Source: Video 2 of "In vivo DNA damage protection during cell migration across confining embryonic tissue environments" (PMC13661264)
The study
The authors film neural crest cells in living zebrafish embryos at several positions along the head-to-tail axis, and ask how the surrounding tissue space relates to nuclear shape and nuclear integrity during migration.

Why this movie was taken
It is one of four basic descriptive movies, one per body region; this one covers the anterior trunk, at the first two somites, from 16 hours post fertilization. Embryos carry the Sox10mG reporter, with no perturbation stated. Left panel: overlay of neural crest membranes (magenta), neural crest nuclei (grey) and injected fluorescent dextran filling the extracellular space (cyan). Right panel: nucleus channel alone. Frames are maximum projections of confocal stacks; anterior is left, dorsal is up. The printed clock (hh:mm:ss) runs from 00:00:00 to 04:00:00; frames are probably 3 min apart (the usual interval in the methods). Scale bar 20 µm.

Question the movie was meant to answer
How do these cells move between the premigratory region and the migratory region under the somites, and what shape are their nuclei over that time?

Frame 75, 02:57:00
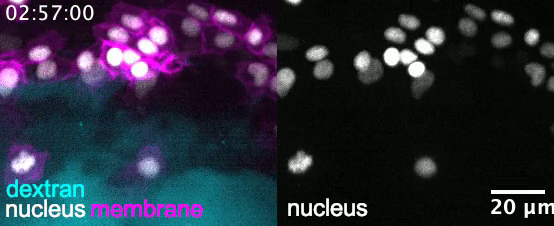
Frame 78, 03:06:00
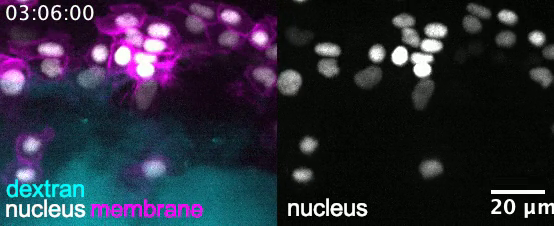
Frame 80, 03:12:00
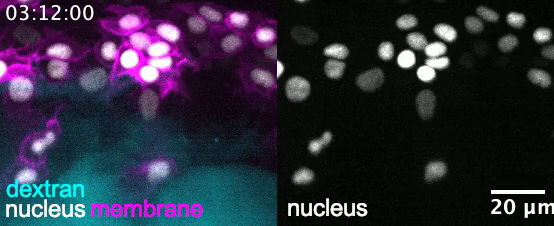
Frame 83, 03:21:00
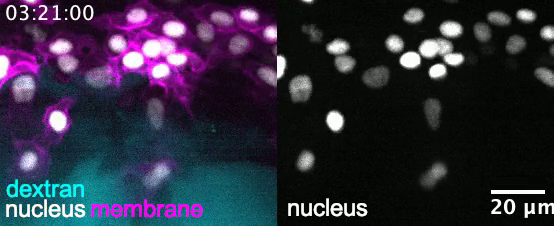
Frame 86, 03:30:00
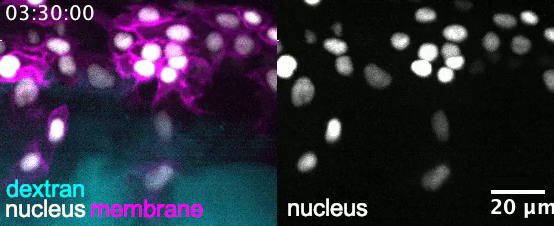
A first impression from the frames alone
A nucleus takes a sharp dumbbell shape about 12 min after chromatin separation and recovers within minutes. Seen: the daughter chromatin masses are apart by 03:00. The dorsal daughter's nucleus is compact at 03:06, a dumbbell with a waist of about 2-3 µm at 03:12, and a smooth oval by 03:18-03:21. This is the tightest nuclear constriction in the movie. It occurs in a cell moving dorsally, against the usual direction, and away from the dorsal exit. Known: the envelope and lamina are still being rebuilt soon after mitosis. Inference: the early post-mitotic nucleus may be unusually soft, so it can be strongly deformed by modest force or use gaps that an interphase nucleus would not.

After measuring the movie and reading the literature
Newborn crest nucleus briefly squeezes into a dumbbell
About 12 minutes after a neural crest cell divided, one daughter's nucleus became a dumbbell for a single frame while the cell moved to a brighter position and soon came back; two other newborn nuclei in the paper's movies deformed similarly about 20 minutes after division, but whether newborn nuclei are unusually soft could not be tested.

First, what could not be tested: the cause. Projections carry no stiffness, lamin or depth information, and no newborn and interphase nuclei could be compared under the same load.

A neural crest cell in the ventral anterior trunk divides at about 03:00. Twelve minutes later its upper daughter's nucleus is a dumbbell for exactly one frame, and within three to six minutes it is a smooth oval. Circularity falls from 0.96 to 0.65 and returns to 0.86, then 0.95; the sister stays at 0.88 or above. The neck is 2.7-3.1 µm wide, carrying half the signal of the rear lobe but 80% of the front lobe. It is the least circular nucleus segmented in the lower field.

The movie shows the sequence. A narrow protrusion leaves the rounded daughter, the nucleus bridges body and protrusion, then sits in the protrusion with the old outline empty behind it. Nuclear signal at least doubles while the sister hardly changes, and membrane brightens too; I infer a move to a shallower plane. The intermediate signal at the dumbbell frame argues for one nucleus half-way, not two overlapping.

Does it repeat? I counted 14 newborn nuclei in three movies. Within 15 minutes only this one fell to circularity 0.70 or below. Among ten followed for 21 minutes or more, three did. The posterior case is strikingly similar: nub at 15-18 minutes, elongated and narrowed at 21-30, oval again beside its round sister by about 33.

Is that softness? Four divisions could be compared with their mothers, and they disagree. Two (this one and the posterior one) gave a daughter more deformed than the mother, though not at the same place. One mid-trunk division was neutral. In the other, the mother was already strongly lobed in ten of ten frames before mitosis, and one daughter was then round. Lobed nuclei with no visible recent division are common in three other movies. The nucleus here also came back near the same projected spot without a waist, which fits stiffening, another depth, a widened passage or a neck in the cell itself.

The paper reports reversible deformation, mild in the anterior trunk, and tracked daughters as separate cells; I found no passage on time since mitosis. Its figures were unavailable; the supplementary figures do not show this event. In cancer cells, stiffer G1 nuclei change shape more in confinement, so timing alone cannot show softness.

Verdict: a real, brief squeeze of a known kind, most simply explained by re-spreading after division. Testing softness needs 3D stacks at one minute or faster, a lamin reporter and position-matched interphase nuclei.

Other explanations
1. Special early post-mitotic softness: about 20% as a contributing factor. The needed test, newborn v interphase nuclei under the same load at the same place, cannot be run on projections.
For: 3 of 10 nuclei followed 21 min or more reached circularity 0.70 or below; 2 of 4 divisions (this one, mother 0.96 solidity at f72 by the looser a check mask; posterior, mother 0.95-0.98 at f19-23) had a daughter more deformed than the mother; no waist about 33 min after separation (f87).
Against: in mid-trunk the left mother was strongly lobed in 10 of 10 frames f98-107 (solidity 0.81-0.85, circularity 0.54-0.69; lobes withdrew into one nucleus by f109), while one daughter stayed 0.92-0.98 / 0.85-1.00 and the other reached 0.88 / 0.65 at f123. The second mid-trunk division is neutral (mother 0.89-0.96, daughters 0.91-0.97). 13 of 14 newborn nuclei had no circularity of 0.70 or below within 15 min, when softness should be greatest.

2. Intrinsic lobing of a reforming nucleus: about 10%. For: posterior daughters were mildly bilobed at f26-27, 3-6 min after separation (circularity 0.82-0.93); kinked mid-trunk newborns. Against: this nucleus was round at f77-79 and the dumbbell coincides with movement.

3. Overlap or identity swap: about 3%. No leftover nucleus; intermediate signal.

4. Turning or depth tilt alone: about 2%; it may exaggerate the waist but does not explain the neck and the empty cell body.

5. Movement during the z-scan: under 1%. 100 µm stacks, 1 µm steps, 50-100 ms exposures: seconds per nucleus (inference). Nub at f79 and tail at f81 also argue against.

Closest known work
Nearest opened: PMC13661264 (passages): transient reversible nuclear deformation in migrating crest, mild in the anterior trunk. Same system, reporter and kind of deformation. Left as new: only the timing, 3 of 10 newborn nuclei followed 21 min or more deforming at about 12-21 min.

PMC6627020 (opened, passages): HT1080 cells; G1 nuclei stiffer than S/G2 by atomic force (991 v 767 Pa), yet more irregular with larger shape changes in confinement. Related cell-cycle effect; in vitro, whole G1, not the first 20 min. Shows that large deformation in G1 need not mean softness.

PMC9271085 (opened; commentary on Akhmanova 2022, original not opened): mitosis of a surrounding cell lets a macrophage nucleus in. Differs: the dividing cell is not the migrating cell.

Abstracts only: PMC5023730, PMC8129912 (nuclear rebuilding after mitosis), PMC9214262 (trunk crest division and fate).
Seven searches found no report of newborn migrating nuclei deforming more in vivo; searches cover open titles and abstracts only.

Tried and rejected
- Two nuclei or identity swap: rejected.
- Repeated or spliced frames: none in f76-85; f1-15 are the title.
- Saturation: none in this nucleus at f80; affects brightness from f81.
- Rod at f95-96: judged a metaphase plate.
- Fixed-line widths at f79, f81, f86-88: discarded, line misses the nucleus.
- Laser-ablation pair as a division: already two nuclei at f68-71.
- Main-movie division at f47-48: neighbours prevent clean tracking, not counted. Low values in the central division at f66-67 are a merge with a neighbour.
- My first draft said other movies went against softness as a rule; the posterior division contradicts that, so it was narrowed to "cannot tell".

